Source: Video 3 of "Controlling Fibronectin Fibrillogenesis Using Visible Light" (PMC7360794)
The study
The authors use atomic force microscopy (AFM) and fluorescence microscopy to follow how cultured fibroblasts handle a layer of human plasma fibronectin adsorbed to a surface, and test whether illumination matters.

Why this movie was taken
To apply light while a living cell was being scanned. A fibroblast (rat embryonic in the figure legend, mouse embryonic in the movie caption) sits on unlabelled fibronectin; the field shows part of its edge and the neighbouring fibronectin layer. There is one panel and no fluorescent marker: these are contact-mode AFM deflection images at 37°C, in which the colour scale reports cantilever deflection as the tip scans, not a particular molecule. Partway through, the area is temporarily lit through a 20x lens with an unfiltered fluorescence lamp (10 or 15 min; the paper gives both). The thick white line traces the cell outline when the light came on. The meaning of the white arrows is not stated for this movie. Frame interval and scale are not given; no clock is printed.

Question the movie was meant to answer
What happens to the cell edge and the fibronectin layer before, during and after the period of light?

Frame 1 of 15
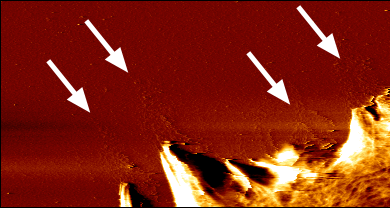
A fibroblast is gripping a layer of plasma fibronectin, and this frame catches its edge together with the matrix it can work on. In fibroblasts generally, integrins such as α5β1 bind fibronectin and couple it to actin. Traction through these adhesions lets the cell hold its shape and move, and can unfold adsorbed fibronectin so that it assembles into fibrils (PMC2585069). The experiment asks whether strong unfiltered light disturbs this partnership, above all the pulling of fibronectin into fibrils, but also adhesion and contraction.

No outline has been drawn yet, so this is presumably the state before light. The cell edge is drawn out into tapered, stiff-looking projections with concave margins between them, as expected of an edge under tension and anchored at its tips. Fine strands across the cell body are probably cortical actin bundles felt through the membrane.

Most of the fibronectin layer is smooth, but faint granular tracks run outward from the projections, and the arrows point toward them. They are most likely fibronectin nanofibrils pulled by adhesions as the cell withdrew: in the study's companion AFM movie, with no stated light step, similar tracks left ahead of retracting tips are labelled as such. Membrane remnants remain possible, because deflection reports slope and not composition. One frame cannot show whether the edge is moving.

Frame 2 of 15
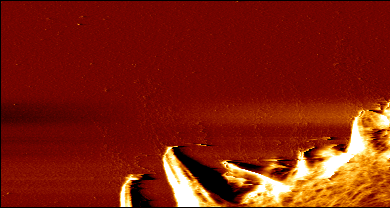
The fibroblast is remodelling its margin between projections while largely keeping its anchored tips, and with no outline drawn yet this is presumably baseline behaviour without the lamp. The tall mound between the middle projection and the corner further along the edge has gone, leaving a lower, textured margin with a small pointed spike. A ruffle or bulge of membrane probably collapsed or was drawn back as local actin turned over; the tip pushing on a soft, loosely attached edge could contribute.

The main projections persist with only small, mixed shifts: the outermost tip reaches slightly farther, while its neighbour and the far corner sit slightly back. That fits adhesions holding the tips against contraction, rather than retraction of the whole edge.

The granular tracks stay in place in the fibronectin layer while the membrane changes, which favours material fixed to the surface, either remodelled fibronectin or residue, over living thin protrusions.

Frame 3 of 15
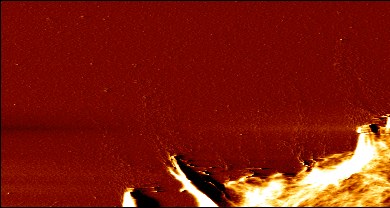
The fibroblast is now withdrawing along most of its visible edge, and since no outline has been drawn yet, this retraction presumably began without the lamp. Specks in the fibronectin layer stay put while the outermost tip, the far corner and the margin between them all move back toward the cell body, so the movement belongs to the cell and not to stage drift. This revises the earlier picture of tips simply holding against contraction.

The adhesions do not yield equally. The short middle projection has collapsed into the margin, whereas its long neighbour draws back less, becoming thinner and splitting into strands near its end. Probably actomyosin pull is exceeding grip at weaker adhesions while stronger ones resist; forces from the scanning tip may help them let go.

Fine granular strands now lie on ground just vacated, especially beyond the long projection and the former spike. This strengthens the idea that retraction leaves tracks, either pulled fibronectin or membrane residue, which deflection cannot tell apart.

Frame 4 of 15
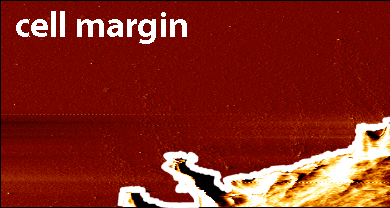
The fibroblast has reached the start of illumination, judging by the traced margin, and its edge already carries the retraction seen in the earlier frames. Over this interval the retraction is small and uneven: the outermost tip and far corner nearly hold position, while the long projection's split end becomes blunter and slightly shorter. Probably a few weaker attachments at that end gave way while stronger adhesions held. The thick line covers the edge itself, so small movements are uncertain.

Behind the margin, the cell surface has gone from finely fibrous to coarser folds with dips, including one at the far corner. Slack membrane and cortex bunching as the edge contracts could do this, though altered tip tracking could too. A single frame cannot tie it to the lamp.

The fibronectin layer shows no new fibrils or clearing. Its older granular tracks persist, though fainter. This outline is now the reference: further withdrawal must be judged against an edge that was retreating before the light.

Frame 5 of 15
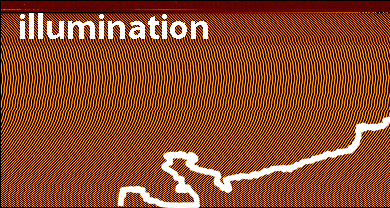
The fibroblast and its fibronectin are now under the lamp, but their response cannot be read: regular stripes cross cell and matrix alike, probably flickering lamp light reaching the deflection detector. The unchanged outline is the earlier tracing, so it does not show that the edge held still.

The normal strip at the top of the scan suggests the light came on during this frame. Frame 4 has no stripes, so its coarse folds and the preceding retraction most likely arose before the light; it is better read as the last pre-light state.

In other cells, strong blue and ultraviolet light excites flavins and porphyrins, producing reactive oxygen that can damage membranes, disturb actin and adhesions, or trigger contraction. Fibronectin could also be oxidised directly. None of this is visible here. Disturbed force control could also make the tip press unevenly, a mechanical alternative for any change seen after the light.

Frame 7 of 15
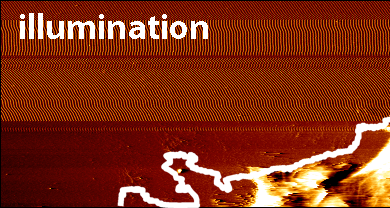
The fibroblast has pulled its edge far back during the lit interval, the largest withdrawal so far. Where the stripes stop, probably because the lamp went off partway through this scan, both tapered projections are gone. The whole fibronectin layer has also shifted by almost a tenth of the field's depth, away from the cell, while the drawn line stayed fixed to the image. The line therefore no longer marks the old edge, which now lies beyond it. Measured against the layer, the central margin has withdrawn as well, although it seems to reach the line, and the far corner has moved back by about a tenth of the field's width.

The remaining edge gives very strong deflection with abrupt dips, as expected if the cell has drawn up into a taller, steeper body. Probably adhesions failed while actomyosin tension persisted, perhaps through photo-oxidative damage. The earlier slow retraction and uneven tip forces remain alternatives, and the stripes hid when release occurred.

The fibronectin layer keeps its older tracks, and granular strands also lie on ground that both tips covered when the light came on. They may have formed beneath the cell before the light or during release. A small lump sits where a side spur of the long projection touched down in frame 3, so it is probably a torn-off attachment. A loose-looking rough patch lies beside the central margin.

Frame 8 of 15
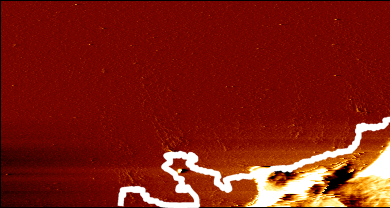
The fibroblast stays contracted now that the lamp appears to be off, with neither clear respreading nor another large withdrawal. The stripes have gone, the fibronectin layer has not moved since late in the previous scan, and the margin lies close to where it was then: both projections are still missing, and the far corner and central margin both remain behind the edge held at light onset. The drawn line is now offset from that old edge, so the central margin's contact with it does not mean the center held. Most of the pull-back therefore happened during the lit interval, and its persistence argues against a passing optical artefact. Remaining central adhesions probably still resist actomyosin tension; whether the cell is injured or only paused cannot be told yet.

The now readable layer keeps its granular tracks, which continue into ground once covered by the two tips, with no broad loss. The small lump also stays put, as expected of surface-bound matrix or cell residue. The rough patch beside the lower central margin has largely smoothed out, so it was probably loose membrane or unstable tip contact.

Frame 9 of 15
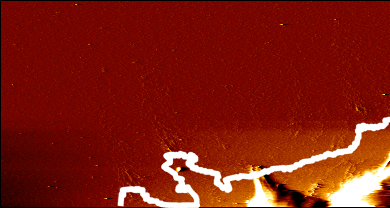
The fibroblast is withdrawing again after the lamp appears to have gone off, so its retraction outlasts the light. The broad margin between the central attachment and the far corner has pulled out, leaving a deep, mostly smooth bay. At the center, a narrow tapered strand stays close to where the margin stood in the last scan, as expected if one strong adhesion cluster resists while its weaker neighbors fail and actomyosin draws the cortex inward. Its tip meets the drawn line only because the layer has shifted beneath that line; it lies well behind the edge held at light onset. The dark band beside the strand is probably the tip losing contact behind a steep slope, not a hole in the matrix.

Frame 8 was therefore a brief lull, not a stable contracted state. Delayed photo-oxidative damage could explain the renewed release, but so could the earlier retraction or pushing by the tip on poorly held membrane.

Rough strands remain on part of the vacated ground, near the new margin, and are probably membrane residue or pulled fibronectin. The older tracks, the strands at the former tips and the small lump persist, so the fibronectin layer shows no broad stripping.

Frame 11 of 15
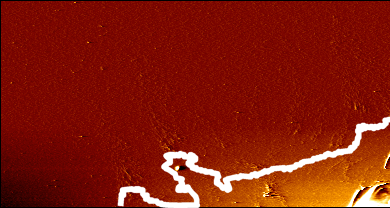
The fibroblast has lost its last central anchor, and most of its body has pulled out of the field. The release came in two steps: the tapered strand first thinned and split near its tip while the far-corner margin crept back, then the strand and its broad base vanished within about one scan. This fits a few strong adhesions carrying a growing share of actomyosin tension until they failed together, although the scanning tip may have helped detach them. A rounded, ridged lobe and a small sliver remain near the far corner, probably folded cortex on a contracting, rounding cell. Whether the cell is dying cannot be judged from this edge.

Smooth ground replaces the dark band, supporting lost tip contact instead of a hole in the matrix. A rough clump sits where the strand ran, and fine lines inside the old far-corner margin stay fixed, so some cell residue or pulled fibronectin was left behind. The older outer tracks persist, so even near-complete withdrawal has not visibly stripped the fibronectin layer.

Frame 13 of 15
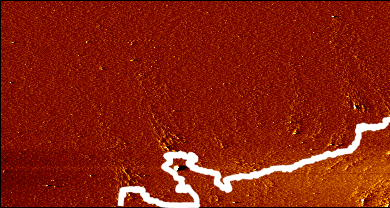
The fibroblast has now let go of almost all the ground in view, completing a withdrawal that was already under way before the light. The sliver near the far corner shrank to a trace first, while the ridged lobe shifted only slightly; the lobe then disappeared within about one scan, leaving a rough patch at the field's corner. As with the central strand, slow yielding ended in abrupt release, as expected when the last adhesions fail under remaining tension. Whether the cell rounded up nearby or came off, perhaps helped by the tip, lies out of view.

The clump on the strand's path has flattened but not vanished: a low remnant keeps its place, so loose material probably came away from a fixed residue. Fine oblique lines remain on ground the cell once covered, either fibronectin pulled into fibrils or retraction residue. The outer tracks look stronger, but the grain of the bare layer has strengthened about as much, just as the cell's steep body left the field. A rescaled deflection range or better tip tracking therefore explains it more simply than new assembly. The fibronectin still shows no broad stripping.

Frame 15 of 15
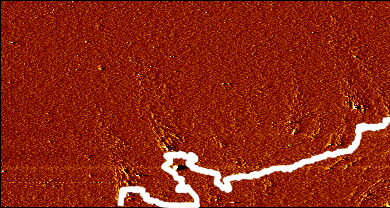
The fibroblast has not returned to the ground it left, and its last remnant at the far corner has now gone except for a speck at the field's edge. The raised part of the rough patch there disappeared within one scan, and little changed afterwards. Beneath it lie oblique ridges that keep their places, so the patch I described was partly cell material over fixed strands. These ridges and the lines nearer the old margin run steeply across the direction of the tracks at the long projection's tip, and roughly along the cell edge that stood here in frames 7–8. They may be material left along the retreating edge or fibrils formed beneath it; they do not simply record pulling toward the cell body.

The outer tracks, the strands at the former tips and the small lump have also stayed put. They look crisper, but so does the grain of the bare layer, so this is not evidence of new assembly. Overall, the cell lost its grip while the fibronectin stayed largely in place, pointing to failure at the cell–matrix link or within the cell, not loss of the layer. Light may have hastened this, but retraction had begun beforehand and scanning may have contributed.

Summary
A fibroblast holds its spread shape by balancing actomyosin pull against integrin adhesions to fibronectin; when tension exceeds grip, the edge retracts. Only frame numbers give time here. In frames 1–4 the cell was already withdrawing slowly and unevenly: the middle projection collapsed, while the long one thinned, split and partly held. Tracks ahead of its tips, probably fibronectin nanofibrils, suggest still earlier retraction. Lamp stripes hid the edge from frame 5 until partway through frame 7, when both tapered projections had released and the far corner and central margin had drawn back. The fibronectin layer shifted by almost a tenth of the field's depth in that interval while the drawn line stayed fixed, so afterwards the line lies inside the true pre-light edge. The cell paused in frame 8. In frame 9 a deep bay opened beside one strongly held central strand, which let go by frame 11. The last lobe left by frame 13, and only a speck remained at frame 15. The cell probably rounded up or detached out of view. The fibronectin layer and most of its tracks stayed attached.

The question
The movie answers this partly. Before light (frames 1–4) the edge retracted modestly and left granular tracks. During light (frames 5–7) it withdrew farther; at the far corner the average pace was roughly one and a half to two times that before, if scans were evenly spaced. After light it paused, withdrew again and had left almost completely by frames 11–15, with no respreading. The layer was not stripped, and its tracks did not grow relative to the bare grain.

The authors caption this movie as showing that fibril formation is inhibited after light, and an editorial on the work agrees that light impairs it (PMC8044836). This movie alone does not settle it. Once the shift is allowed for, ground released during the lit interval carries at least as much granular texture as ground vacated before, but those strands may have formed under the cell beforehand. Of the ground released later, the center is mostly smooth, which fits inhibition, while the far corner bears oblique ridges. Nor does the movie prove that light caused detachment: the companion AFM movie shows a fibroblast retracting with no stated light step, though it stays in view.

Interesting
First, the densest strands lie where the two tapered tips stood at light onset, not only on ground vacated earlier. They probably mark strong adhesions that had gathered fibronectin before letting go. Their position is secure; whether they predate the light is not, because the cell and then the stripes hid them. Labelled fibronectin imaged at low dose, with and without light, would test this.

Second, release continued after the light and came in steps, with a pause and then abrupt loss of the central strand (frames 8–11). Load passing to fewer adhesions, or delayed oxidative damage, could explain this. Weakened adhesion need not be light's main effect: in the companion fluorescence movie, vinculin adhesions enlarge under repeated imaging while the fibronectin layer stays without fibrils. Paxillin imaging, antioxidants, myosin inhibition and scan-free illumination would separate the possibilities.

Third, the small lump left after the lit interval (frames 7–15) sits where a side spur of the long projection touched down in frame 3. It is therefore probably a torn-off attachment, although aggregated fibronectin is possible. Its place and persistence are clear, its composition is not. Staining for integrin, membrane and fibronectin would tell.

